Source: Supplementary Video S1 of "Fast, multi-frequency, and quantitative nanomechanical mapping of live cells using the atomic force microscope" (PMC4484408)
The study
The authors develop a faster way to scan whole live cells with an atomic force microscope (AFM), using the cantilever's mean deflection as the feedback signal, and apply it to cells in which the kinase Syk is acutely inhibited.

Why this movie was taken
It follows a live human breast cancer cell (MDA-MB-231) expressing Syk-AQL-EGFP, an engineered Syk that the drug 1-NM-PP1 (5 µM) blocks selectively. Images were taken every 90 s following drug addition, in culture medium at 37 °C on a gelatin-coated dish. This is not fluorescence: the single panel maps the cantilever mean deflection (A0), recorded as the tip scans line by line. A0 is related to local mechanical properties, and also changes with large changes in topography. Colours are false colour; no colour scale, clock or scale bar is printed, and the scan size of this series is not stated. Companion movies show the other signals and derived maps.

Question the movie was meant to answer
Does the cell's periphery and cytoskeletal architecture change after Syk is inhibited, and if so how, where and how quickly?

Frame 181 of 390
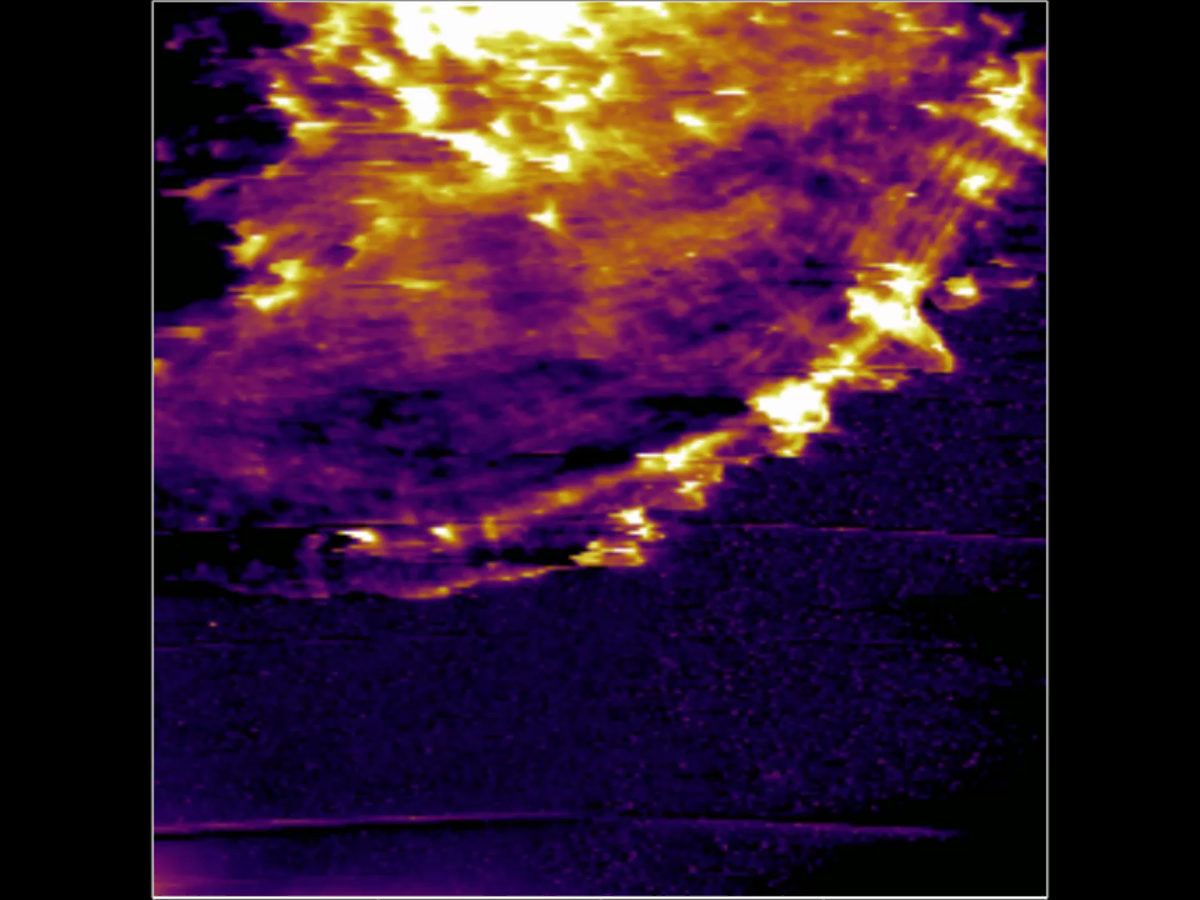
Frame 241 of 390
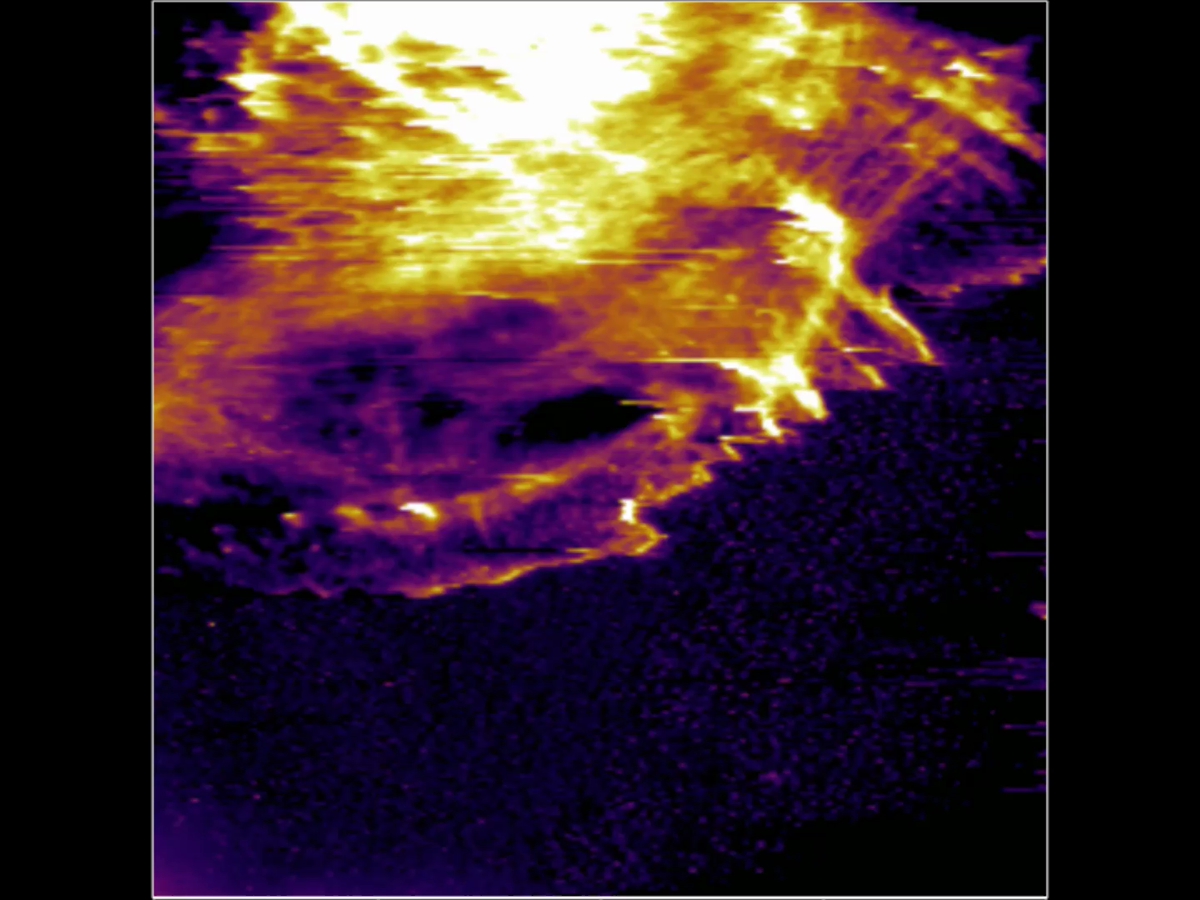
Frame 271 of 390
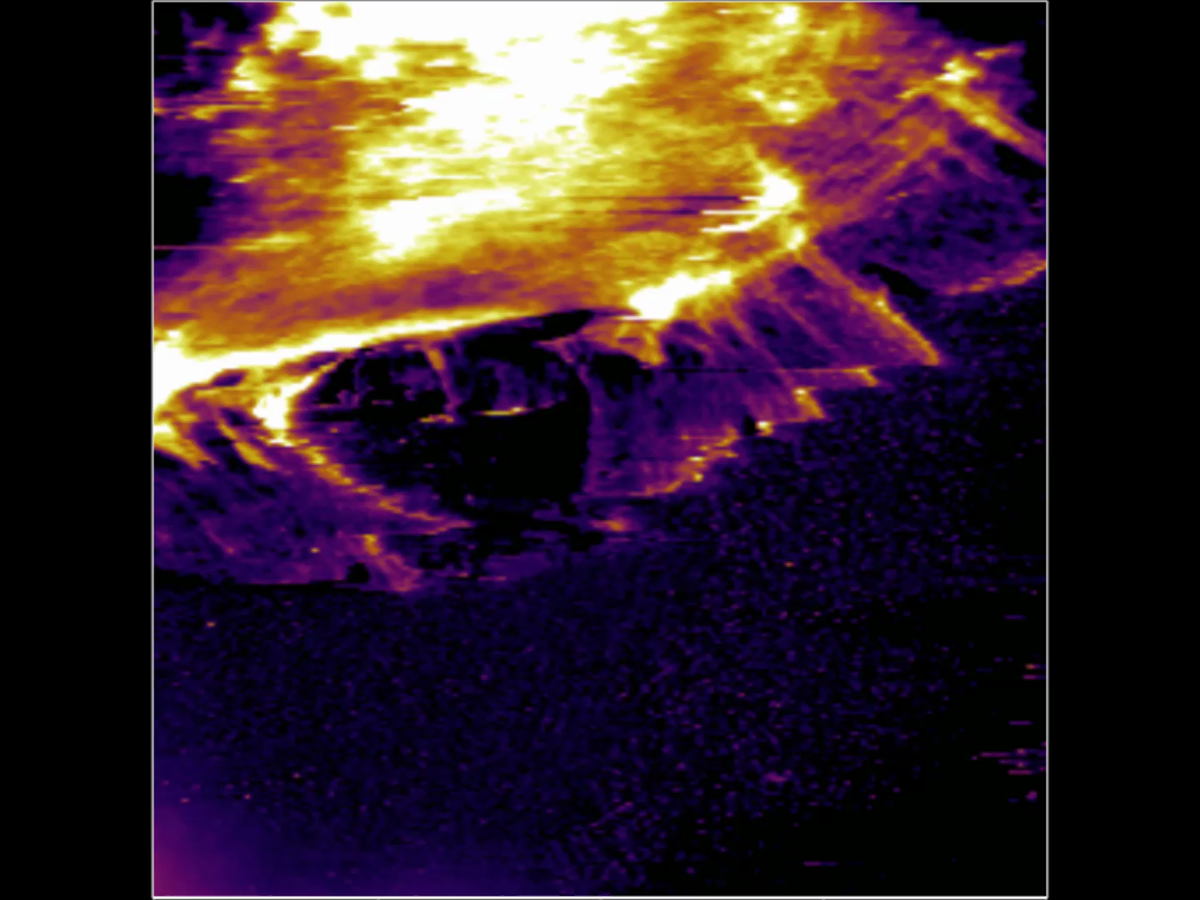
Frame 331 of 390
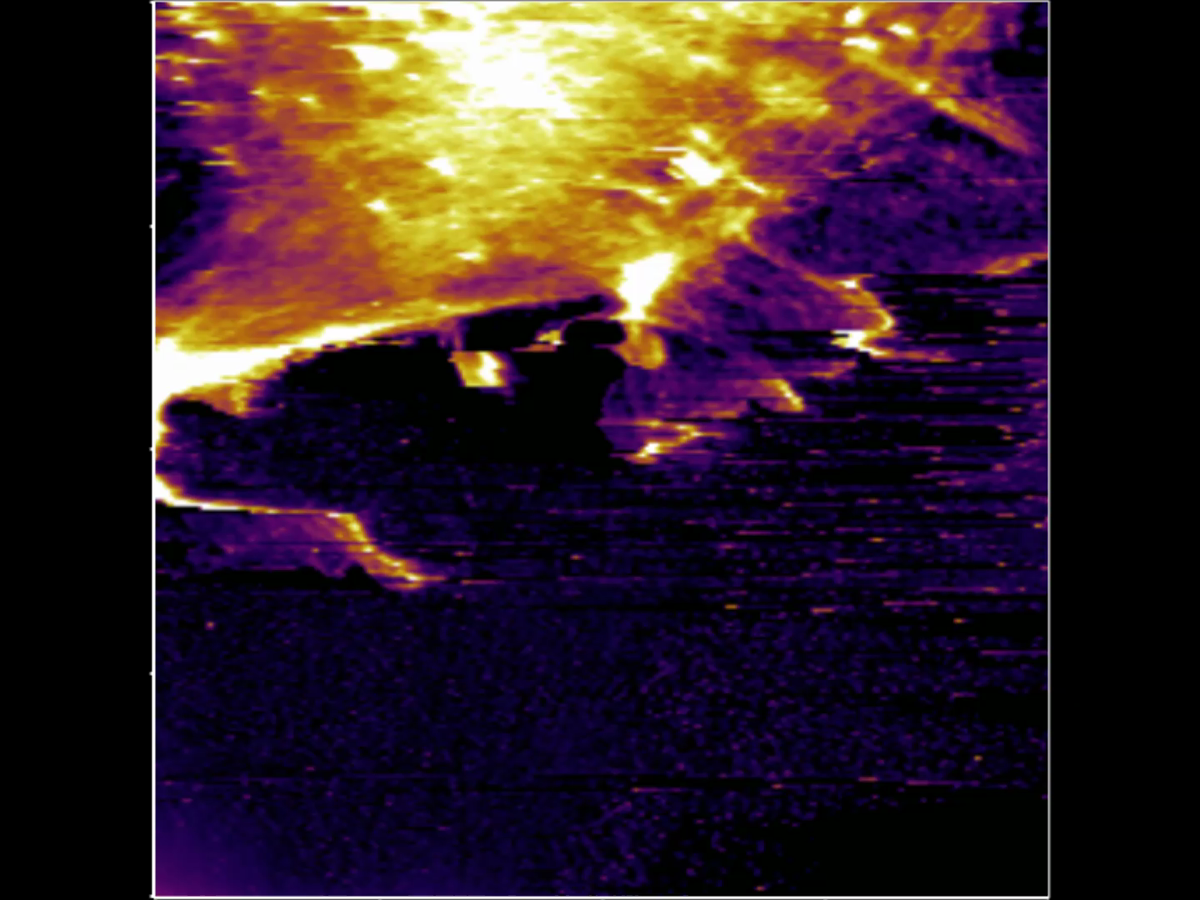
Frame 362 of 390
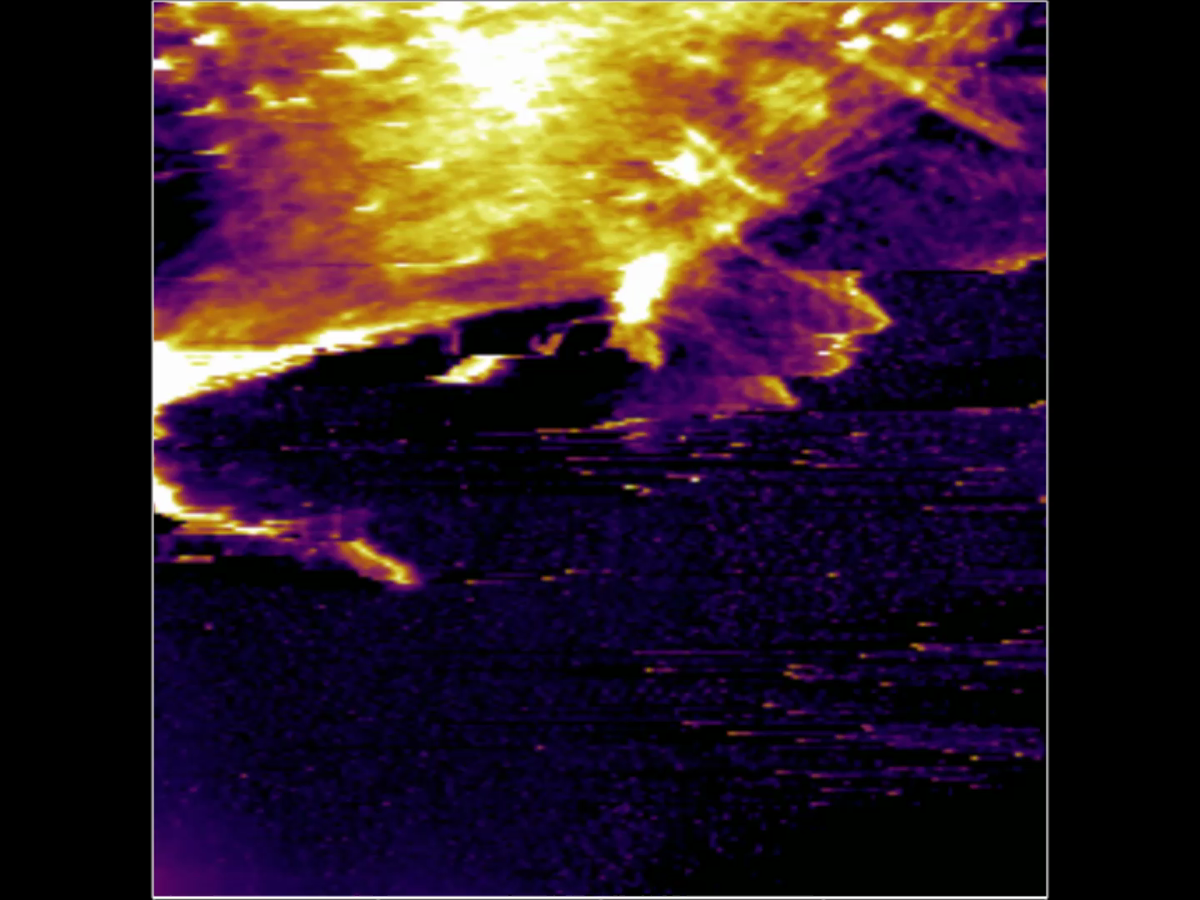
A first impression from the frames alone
One tether stretches about 3.5-fold from a pinned tip, then slips to a second holding point without collapsing. The spur tip first creeps inward (61 to 155), then stays within measurement error to about 310 while its base recedes. The straight tether lengthens from about 58 to about 200 close-up pixels. In 310 its outer half is strongly deflecting and its inner half faint. By 331 the tip has jumped inward by about 8% of the scan width, near a node already visible on the shaft in 241-310, and it holds there in 362. A tether losing its only anchor should recoil fully. Stopping near an existing node suggests several adhesions in series that fail from the tip inward, a stepwise unzipping the notes describe only as an anchor giving way. Dragging by the AFM tip could also move it.

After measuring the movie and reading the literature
Cell-edge tether half lost during microscope disturbance
As one drug-treated breast cancer cell shrank, an edge fibre stayed pinned at its far tip while its base drew back, then lost its outer part but kept its inner part in place; the loss began in a few scan lines where the microscope signal was disturbed, so the probe may have helped tear it.

What cannot be tested comes first: there is no unscanned control, lateral-force record, adhesion label or scan after the release, so neither its cause nor the holding site is settled. Everything below is one tether, one event, one cell.

A retracting cell often leaves thin fibres whose tips stay stuck while the body pulls away. This tether does that: in 6 of 6 scans from 151 to 301 its tip stays within about 25 px on a 900 px panel while exposed length grows from about 60 to 214 px; drift is a few pixels. The 3.5-fold figure holds as exposed length but not as stretch: node-to-tip distance grows 1.2-fold while exposed length grows 1.65-fold.

The ending differs from the first reading. In 331 the tip has not jumped: edge rows at the old tip lie within 3 px of their place in 301, and indentation and loss maps show a strand there too. The outer part is gone only in the last scan. The new end, about (892,321), is not the visible node, which lies about 52 px away and itself moved about 33 px inward, meeting one of the reader's own refutation tests.

In 331 the displaced stretch spans about eight scan lines where A0 falls and A1 rises abruptly over the fan. A detector found such a band on the fan in 1 of 12 scans, this one. A0 motion profiles suggest the scan ran upward, so the probe met the old tip just before; A1 does not settle it. Against the probe: neighbouring teeth retreated between earlier scans with no band, the tip had survived repeated scans, the drug lowers adhesion, and the band could follow from the fan coming loose. I put probe help at 0.5.

That the inner part is still held is likelier, 0.7: the shaft above row 321 moved only 2-7 px after the loss, though this is one scan. A discrete second adhesion and distributed sticking of shaft or fan cannot be told apart.

S4-S6 contain one scan more than S1-S3, between 271 and 301, so that gap is probably 180 s.

The paper reports edge retraction and adhesion release, not this tether; its supplement movie pages show only first images. The nearest opened paper describes retraction-fibre tips that stay or slip; shaft adhesions and AFM detachment of filopodia are also in print. What is left is one ambiguous instance, of low interest beyond a caution about probe effects.

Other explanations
1) Spontaneous distal failure under contraction, probe irrelevant: FOR: base receding, lowered adhesion after inhibition, neighbouring teeth retreat without a band. AGAINST: coincidence with the only fan band in 12 scans. About 0.4.
2) Pure imaging artefact (outer half only bent or skipped): AGAINST: next scan is clean there and still lacks it, apart from faint signal. About 0.1.
On where it holds, separately: distributed sticking of shaft or fan (about 0.6) against one discrete second adhesion at (892,321) (about 0.35; no bright spot there in 241-301) against the visible node (about 0.05; it moves about 33 px inward and lies about 52 px away). Not testable without labelling.
Drift: excluded by speckle registration.

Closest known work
Nearest: PMC10165398 (opened). Same: retraction fibres left by contracting cells, tips fixed in mitosis or slipping inward with Accutase. Different: optical, enzymatic de-adhesion, HeLa cells. Left as new: only one AFM instance in which the outer part of one fibre goes and the inner part keeps its place, with the probe as a possible cause.
PMC9018134 (opened): AFM tip scanned across filopodia until they detach; fixed cells, deliberate force ramp.
PMC6213139 (opened): AFM of live thrombocytes; edges retract leaving patches, and the loosened cell is swept off by the tip.
PMC4167701 (opened): adhesions along filopodia shafts in spreading cells, so several holding sites are plausible.
PMC4348644 (opened): AFM tip motion and cantilever collision often damage samples.
PMC8921176 (opened): trailing-edge adhesions and retraction; no stepwise fibre release in the passages read.

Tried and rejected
Drift as cause. A strictly alternating 13-scan sequence: 271-301 and 301-331 both show large top motion, resolved by the extra S4-S6 scan. High-pass matching of S5 and phase to S1-S3 was inconclusive; cell-edge matching put the last three S4/S6 scans at S1 301, 331, 361, with some mid-series ambiguity. Automatic A1 tip tracking failed on streaks. Substrate streak burden as a mark of scan 331 failed: it is ordinary lower in the image. A downward reading of 331 was dropped. S5 is saturated here.

